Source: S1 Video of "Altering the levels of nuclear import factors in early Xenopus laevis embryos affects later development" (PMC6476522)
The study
The authors inject mRNA into Xenopus laevis embryos at the two-cell stage so that the two halves carry different levels of nuclear import factors, and follow later development. NTF2 is an import factor for Ran; importin α carries cargo into the nucleus; lamin B3 (LB3, GFP-tagged) is an imported nuclear lamina protein. The mRNA amounts were chosen from earlier work as those that most decrease (NTF2) or increase (importin α + GFP-LB3) nuclear size.

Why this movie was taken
To follow neural plate closure in whole living neurulae (about 20 hours post fertilization, 22°C). Brightfield, one image every 5 min; no fluorescent marker is described for this movie. Four panels, one embryo each: A, GFP mRNA in the left side (control), 4 h; B, NTF2 in the left side, 4 h; C, importin α + GFP-LB3 in the left side, 5.5 h; D, importin α + GFP-LB3 left and NTF2 right, 9 h. Embryos come from different batches and days, so timing cannot be compared between panels. Panels A to C are black in the last frame. No clock or scale bar is visible in the first and last frames.

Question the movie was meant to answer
How does neural plate closure proceed in the two halves of each embryo?

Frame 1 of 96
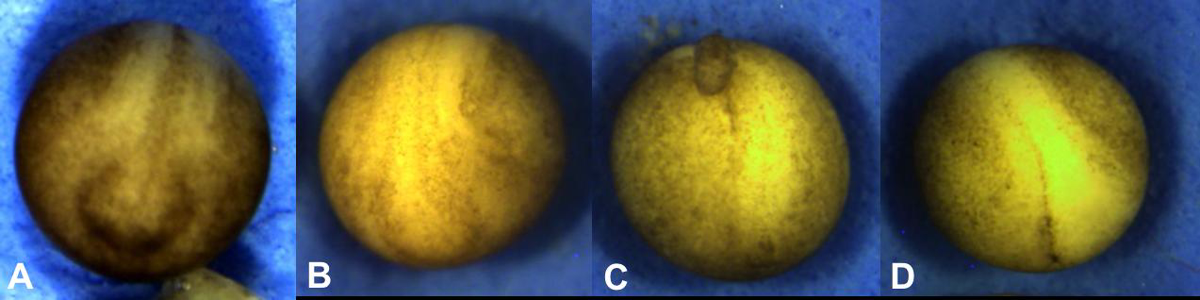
These are four living Xenopus neurulae, each with a neural plate of thickened dorsal ectoderm that has to roll into the tube that becomes brain and spinal cord. Normally, plate cells intercalate toward the midline, lengthening and narrowing the plate, while actomyosin constricts their apices so that it bends. The folds at its edges rise, meet and fuse, and epidermis covers the tube. Constricting apices concentrate surface pigment, so hinges and folds tend to darken.

The first cleavage usually separates left from right, so mRNA injected into one cell mostly stays in one half and the midline becomes an internal comparison. NTF2 should shrink nuclei and importin α with lamin B3 enlarge them. The experiment asks whether the halves then fold in step, though import could also act through altered cargo delivery or gene expression.

All four plates still appear open. The control has a pale, broad plate ending in a dark anterior crescent, probably the anterior fold and cement gland region. The NTF2 embryo shows faint lengthwise bands. In C and D a dark line marks the probable midline groove, and in D the close-up shows pale plate grading into pigmented lateral ectoderm, with no sharp raised fold. Brightness differs across the midline in C and D, but lighting and tilt could cause this, so it is not evidence of GFP or of delay.

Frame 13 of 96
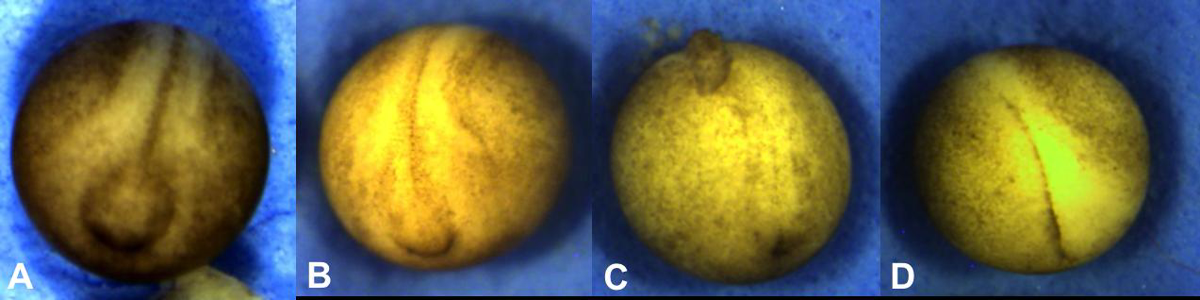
Over about an hour, the plate cells in the control, NTF2 and double-injected embryos have organised a midline hinge, but no folds have met. In the NTF2 embryo, scattered pigment gathers gradually into one lengthwise line, as expected if midline cells are constricting their apices and concentrating pigment while neighbours converge. Its anterior crescent also emerges, partly because the embryo appears to turn. The control's midline darkens similarly and its crescent rounds into a nearly closed ring, probably as the anterior fold rises around the future brain plate. In D, the groove becomes longer and more continuous, with the pale plate mainly on one flank of it.

C differs: its short dark line dims while the surface around it slides by about 4% of the embryo's diameter and a spot at the opposite end darkens. Rolling or pigment dispersal could explain the dimming, so the line may still be the midline groove.

The NTF2 embryo has a sharper, stepped plate border on one flank. The crescent marks the head, so unless the image is mirrored this is the injected left half. In a companion recording, an NTF2 embryo carrying a tracer shows a similar step in its injected half, which makes an NTF2 effect plausible but does not prove it. Both halves still contribute to an open plate.

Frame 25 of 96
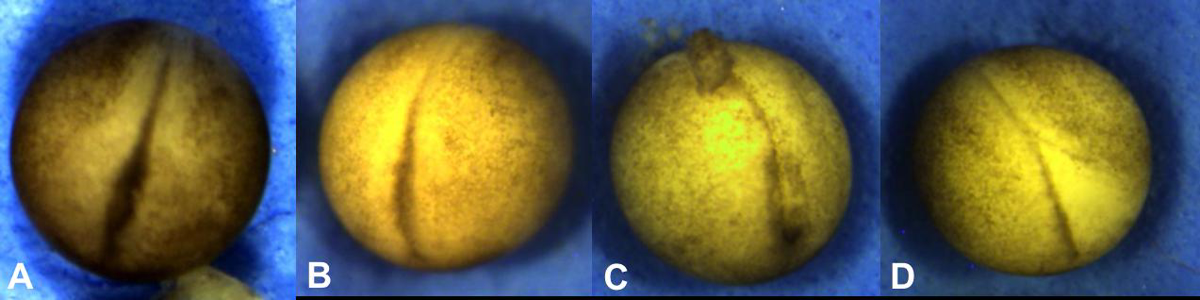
Over this hour the neural folds sweep in from the sides and close down the brain plate in both the control and the NTF2 embryo. The NTF2 embryo's crescent narrows to a pigmented wedge, which snaps into a slit between two consecutive images. The control's ring shrinks slowly, its neck pinches from the trunk side, and it too collapses into an irregular dark slit within one interval. Slow narrowing followed by rapid closure fits apical constriction, which in other Xenopus embryos starts late and dominates brain-plate closure, with the epidermis pulled inward rather than pushing (PMC9340557). A dark slit means apposition, not proven fusion.

C's pigmented bands on either side of the anterior plate approach each other, halving their gap from about 20% to 10% of the embryo's diameter, while a long midline line forms behind them. Its earlier terminal spot was therefore probably anterior neural tissue.

In D, pigmented ectoderm reaches the line over much of its length. A pale wedge persists on one flank, although its inner tip retreats along the line by about 7% of the embryo's diameter. That suggests uneven progress between halves, though tilt could contribute and I cannot assign left or right. D's midline also bows toward the wedge. Allowing for the embryo's roundness, it departs from a straight course by about 13°, against about 5° in the control and 2° in the NTF2 embryo. The fluctuating bright patches in C and D are not evidence of GFP.

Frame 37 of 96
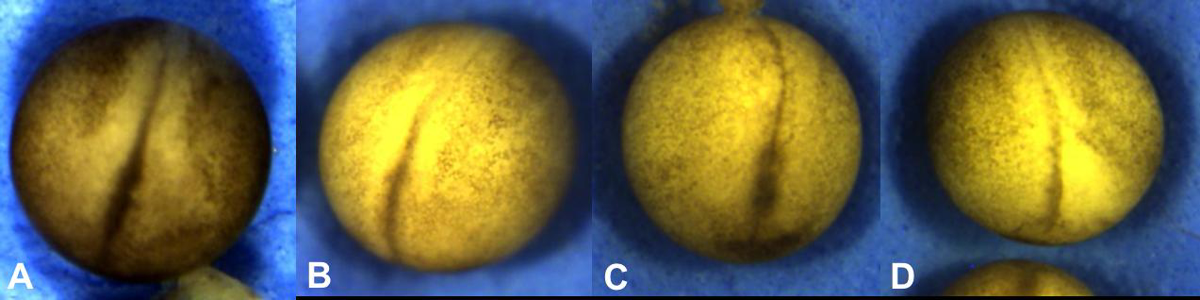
The control's folds keep pressing together along the brain region: over the hour its irregular slit becomes slightly narrower and straighter, as expected when apposed folds zip up. Pale skin still borders its seam on both flanks, so paleness alone does not mean that a half has failed. The NTF2 embryo mainly turns a little; its midline stays a continuous dark seam, so closure is now slow or occurring below the surface. Neither shows the seam disappearing, so fusion is unproven.

In C, the two pigmented bands beside the anterior midline have almost met when the embryo is abruptly turned. The new view shows a single anterior slit of nearly constant width that ends at a transverse dark band, probably the cement gland region. This supports that end being the head.

D is turned abruptly too, yet its pale wedge remains on the same flank, bounded by an oblique pigmented edge, and its tip creeps a few percent of the diameter along the seam. That weakens tilt as the sole explanation and favours a real left–right difference. The midline also stays bowed toward the wedge, by about 10°. If the faint band at the seam's end marks the head, the wedge lies on the importin α + LB3 side and the hollow of the bow faces the NTF2 side. A tracer-marked NTF2 embryo in a companion recording also curves with its hollow toward the injected half, which agrees; its broad pale tissue, however, lies in that same half, so the assignment stays tentative.

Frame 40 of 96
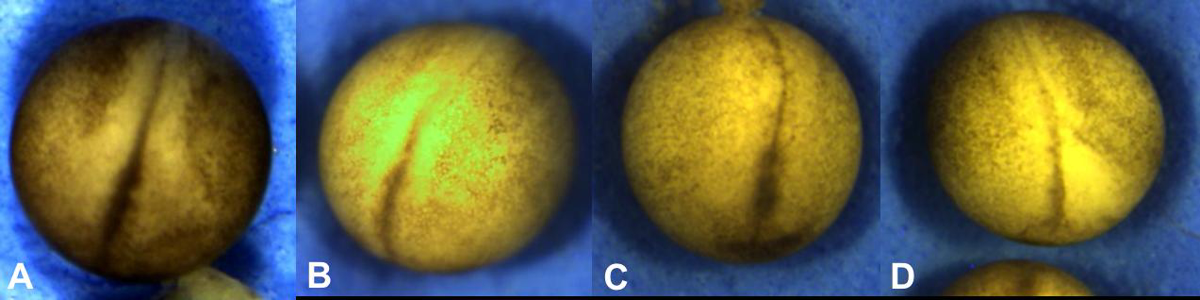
Over these 15 minutes the neural folds barely move in any of the four embryos. The apposed folds of the control and NTF2 embryos keep the same seam, the anterior slit of C stays open or deeply grooved, and D's pale wedge remains on one flank. Once folds meet, the remaining work is probably slower and largely hidden: cells remodel contacts, neural and epidermal layers separate, and the tube forms beneath the surface. The persistent pigment fits constricted apices held along the seam, but it cannot show whether fusion has occurred.

The sudden colour shift in the NTF2 embryo is not evidence of GFP switching on. It appears within one 5-min step, spans both sides of the midline and follows the palest, most brightly lit tissue, so a camera or lighting change is more likely. It therefore cannot identify the injected half, and the seam and pigmented cells beneath it keep their arrangement.

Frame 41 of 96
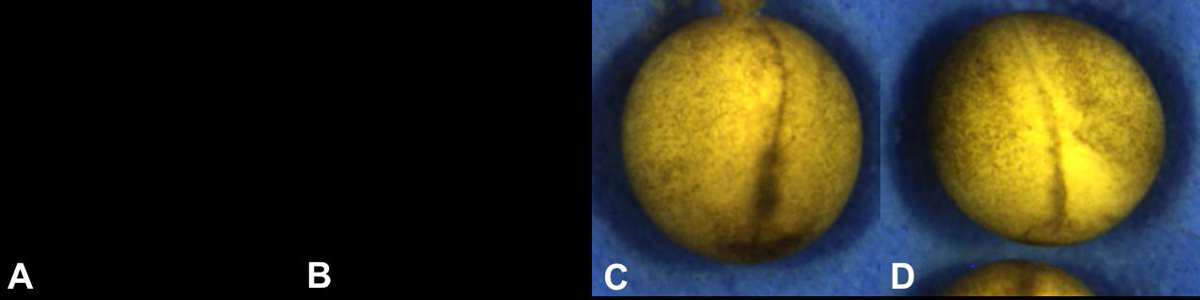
The recordings of the control and NTF2 embryos end here, so the blank panels say nothing about their survival or development. Both were last seen with their neural folds brought together along a dark midline seam, and the NTF2 embryo showed no clear failure of either half to reach it. This does not exclude an earlier or subtler lag, and hidden fusion remains unproven. The NTF2 embryo's colour shift came just before its recording stopped, which further favours a change of illumination over a developmental switch.

In the two remaining embryos, the neural tissue and epidermis do not visibly move in this single step. C keeps its dark anterior groove, probably held by constricted apices, and D keeps the pale wedge on one flank of its midline. One interval is too short to tell slow fold movement from a true stall. The wedge's persistence still fits uneven advance of the two halves, but its cause is unresolved.

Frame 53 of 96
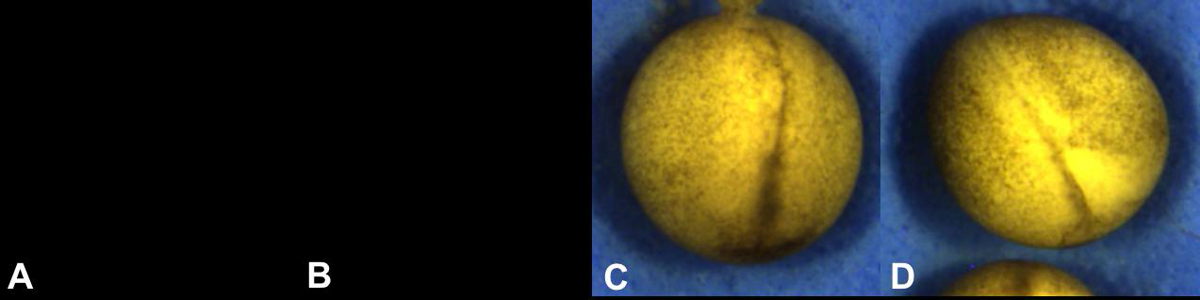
The folds of the importin α + LB3 embryo (C) keep pressing slowly together. Over the hour its dark anterior groove becomes about a fifth narrower in its middle, while the thin trunk seam hardly changes. This fits late zippering and remodelling of contacts between apposed folds, with neither half visibly held back, although a groove can persist over an already fused tube.

The double-injected embryo (D) turns steadily as a whole, by about 17°, and seam, pigment and wedge swing together. Once this turning is discounted, the wedge itself shortens: its inner tip retreats along the seam by about 7% of the embryo's diameter, as pigmented skin reaches the midline there, while the wedge's more lateral border advances less. The lagging flank is therefore still closing, in a zipper-like way from the trunk side, but most of the wedge remains. Tilt alone cannot explain a difference that persists through the turning. Poorly pigmented cells could still contribute to the pale area.

D also begins to lengthen, its outline going from about 1.06 to 1.09 times as long as wide, probably through convergent extension of the body axis. The slow turning could come from that shape change or from early epidermal cilia, which are not visible here.

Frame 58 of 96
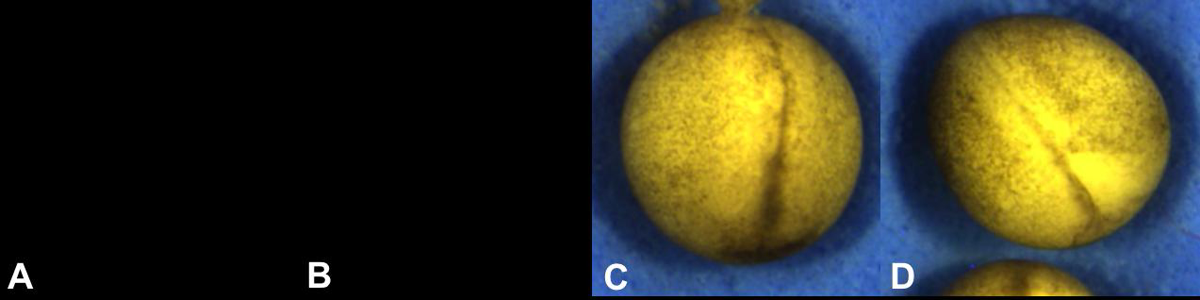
The folds of the importin α + LB3 embryo (C) hold their apposed position over these 25 minutes. The anterior groove is at most marginally narrower, and the trunk seam keeps its small bend and dark edge. The cells along it are therefore probably holding constricted, pigment-rich apices while contacts remodel beneath. Flicker in overall brightness makes smaller changes unreliable, and neither half visibly lags.

The double-injected embryo (D) changes slightly more. Its midline seam gradually becomes straighter and thinner as it swings a few degrees further, consistent with continued tightening of the apposed folds, though the turning alters the view. The pale wedge still touches the seam on the same flank, with a sharp pigmented border, so covering by pigmented epidermis has not visibly caught up there. The seam can thus tighten while the surface beside it remains asymmetric, which leaves open whether the wedge is exposed neural plate or epidermis with little pigment.

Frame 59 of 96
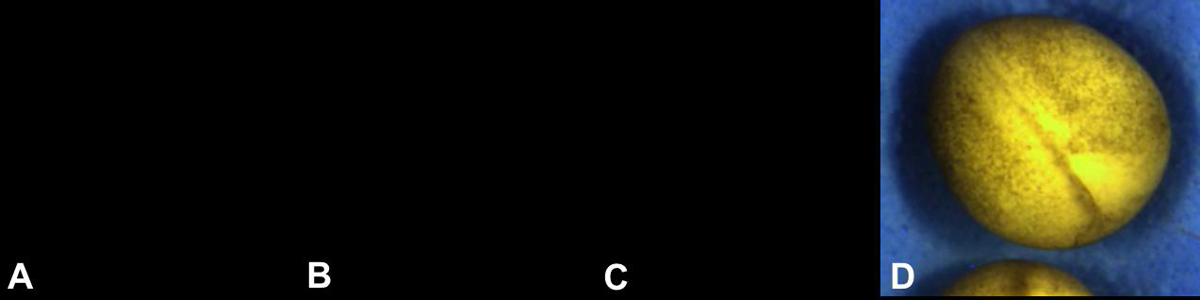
The recording of the importin α + LB3 embryo (C) ends here, so its blank panel says nothing about its survival. Its neural folds were last seen pressed together along a thin trunk seam and a wider, pigmented anterior groove, with both halves reaching the midline and neither visibly held back. Its larger-nucleus treatment therefore did not visibly stop closure in either half. A subtle lag, or incomplete fusion under the groove, remains possible.

The double-injected embryo (D) does not visibly move in this single 5-min step. Its midline seam looks somewhat fainter, but the whole embryo's shading shifts at the same time, so this is not evidence that the folds have fused or that pigment has dispersed. The pale wedge still touches the seam on the same flank behind its pigmented border. From here only D can show whether the epidermis on that flank eventually catches up, and it has no control running alongside.

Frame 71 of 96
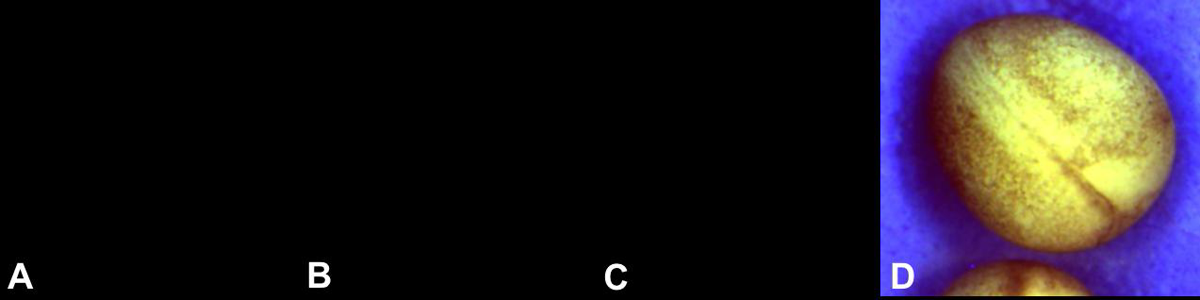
The double-injected embryo (D) straightens its visible midline over this hour while its body keeps lengthening, as expected if the apposed folds tighten over an extending axis. The outline goes from about 1.11 to 1.16 times as long as wide, and its long axis lies close to the seam; the bend in the seam gradually disappears, and its end segment becomes a thinner, straighter line. Intercalating neural and notochord cells probably drive this beneath the surface.

The pale wedge stays on the same flank, but its inner tip shifts slightly along the seam toward the seam's end, by one or two percent of the body length after the embryo's own turning is discounted. Pigmented epidermis is probably still advancing there, yet much of the border swings together with the seam, so the real gain is small. The two halves therefore remain uneven at the surface even though the midline is pulled together.

The abrupt colour change includes the empty background, so it reflects illumination or camera settings rather than pigment loss, GFP or fusion. The seam's persistence confirms that its earlier fading was not evidence of fusion.

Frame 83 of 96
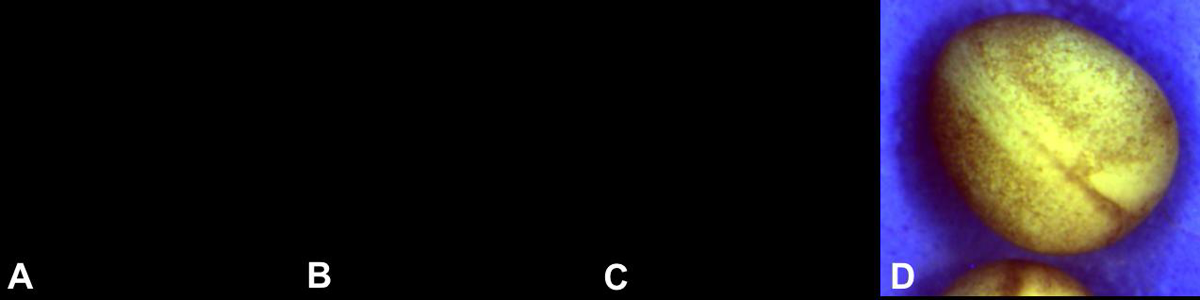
The epidermis of the double-injected embryo (D) is probably gaining a little ground around the inner tip of the pale wedge. Over this hour, pigmented tissue gradually builds up between that tip and the midline, so the wedge border and seam come to meet in a dark fork. The tip also moves toward the seam's end, but nearly all of that is the whole embryo shifting and turning; the advance left over is about 1% of the body length or less. The new pigment could come from spreading epidermal cells or from cells there constricting their apices. Any remaining closure would proceed from the trunk side toward the wedge, as a slow zipper.

The body axis meanwhile keeps extending, the outline reaching about 1.19 times as long as wide, so elongation continues despite the uneven surface.

Most of the wedge remains, with a sharp border and on the same flank, so the halves are still unequal at the surface. The straight seam persists beside it, while farther along only a faint line marks the midline, little changed. That probably reflects an already covered trunk, though fusion cannot be seen. Without a control alongside, the lag cannot be assigned to either treatment.

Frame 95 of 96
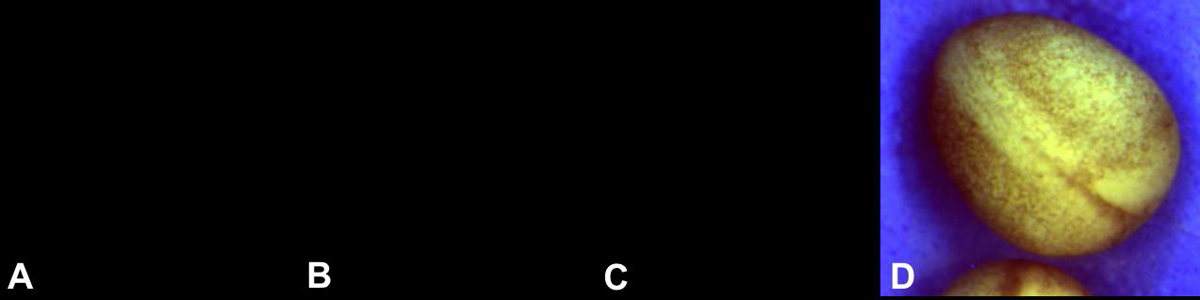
The double-injected embryo (D) has almost stopped closing its pale wedge, while its body continues to lengthen slightly, to about 1.22 times as long as wide. The wedge's inner tip moves toward the seam's end only a little farther than the neighbouring pigment spots and the opposite flank, so most of this motion is the whole embryo drifting. Any real retreat is about 1% of the body length or less.

A pigmented patch does broaden between the tip and the midline, and the wedge's lateral border drifts with its spots, so the epidermis there is not advancing as a sheet. Remodelling is therefore concentrated where border and seam meet, probably by local apical constriction, zipper-like joining of cell edges, or both.

Most of the wedge is still uncovered by pigmented tissue after nearly eight hours, and the opposite flank reaches the seam, so the halves remain unequal at the surface. This fits a regional lag in one half, but a clone of poorly pigmented epidermis would look similar. Without a parallel control or secure left–right assignment, neither NTF2 nor importin α + LB3 can be blamed, and fusion remains unproven.

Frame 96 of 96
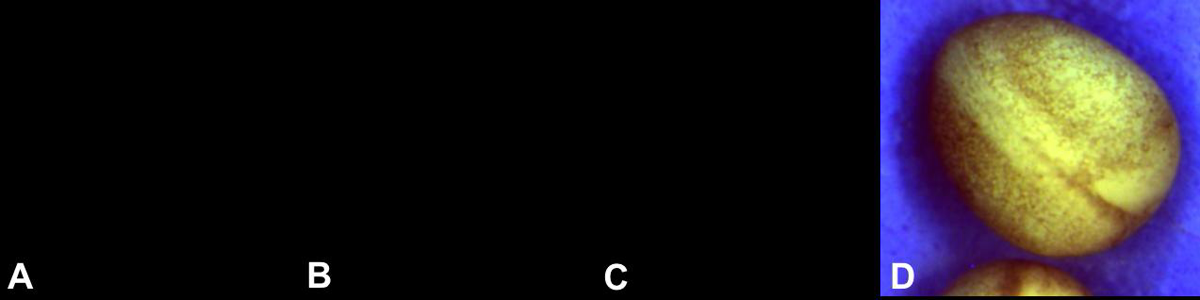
The double-injected embryo (D) does not visibly change in this last 5-min step. The wedge tip, the pigmented patch beside it and the dark seam all keep their positions, as expected because the tip's retreat was only detectable over about an hour. The cells there probably still hold constricted apices while their contacts remodel slowly.

The recording therefore ends with closure uneven at the surface. One flank meets the midline, while the other keeps a pale area behind a sharp border, after roughly eight to nine hours. This could be neural plate that one half has been slow to fold and cover, or poorly pigmented epidermis. In the NTF2 and importin α + LB3 embryos, by contrast, both halves reached the midline much as in the control. An imbalance between opposite treatments might disturb closure more than either alone, but one embryo per condition, without nuclear sizes or secure sides, cannot establish that.

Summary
Neural plate cells narrow the plate and constrict their apices, bending it while surface epidermis follows the rising folds inward. Concentrated pigment marks these movements.

All four plates start open. By about 1 h, a midline hinge is clear in the control and NTF2 embryos. By 2 h, the folds around their brain plates have closed to dark slits, each finally collapsing within one image interval (NTF2, frames 17–18; control, 24–25). The apposed folds then tighten slowly until 3.3 h. The importin α + LB3 embryo's folds halve their gap between 1 and 2 h and lie together by 3 h, leaving a groove that narrows until its last view near 4.8 h. The double-injected embryo forms a bowed seam, and one flank keeps a pale wedge behind a pigmented border. The wedge shortens from its inner tip mainly between about 1 and 5 h, then almost stalls and persists at 7.9 h. This embryo turns by about 30° (frames 30–59) and lengthens from 1.05 to 1.22 times as long as wide.

Times use 5 min per frame; the stated durations are somewhat longer. Fusion is never directly visible.

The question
The movie answers partly. In the control, NTF2 and importin α + LB3 embryos, both halves reach the midline without an obvious lasting lag (frames 25–37; the third also in 53–58). The NTF2 embryo has a stepped plate border, probably on its injected half, before closure (frame 13). In the double-injected embryo, one flank meets the seam while the other retains the pale wedge (frames 37, 53, 71 and 96), and the midline bows toward the wedge (frames 17–37). This suggests uneven closure or epidermal covering. If the head end is read correctly, the wedge lies on the importin α + LB3 side and the hollow of the bow faces NTF2. Tracer-marked NTF2 embryos in a companion movie support the bow but have their pale tissue on the NTF2 side, so this is tentative. The control also keeps pale skin beside its seam, on both flanks, so poor pigmentation could contribute. With one embryo per condition, abrupt turns, no visible nuclei and no parallel control late on, the movie cannot attribute the asymmetry to nuclear size or either treatment.

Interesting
1. The wedge's tip retreats by about 11% of the embryo's diameter over frames 30–59, but only a few percent over 60–96, while its lateral border advances less. Local zippering or apical constriction could outpace sheet-like epidermal advance and then stall. Confidence is good for the movement, low for the mechanism. Membrane and actin live imaging, with a neural or epidermal marker such as Sox2 or keratin, would test this and identify the wedge.

2. Brain-plate folds narrow slowly, collapse within one interval, then the seam changes slowly (frames 13–37, control and NTF2). In other Xenopus embryos convergent extension precedes a late, faster phase of apical constriction (PMC9340557). I am fairly sure of the timing, less of its cause here. Faster imaging of cell apices, and myosin inhibition begun before or after apposition, would separate these steps.

3. The double-injected embryo's midline bows by about 10–13° (frames 25–37), beyond what its roundness explains; the control shows about 5° and the NTF2 embryo 2–3°. Unequal extension of the two halves could cause this. Confidence is moderate for the bow, low for the cause. Lineage tracers in each half, with cell counts, nuclear sizes and intercalation rates in several embryos, would test it.

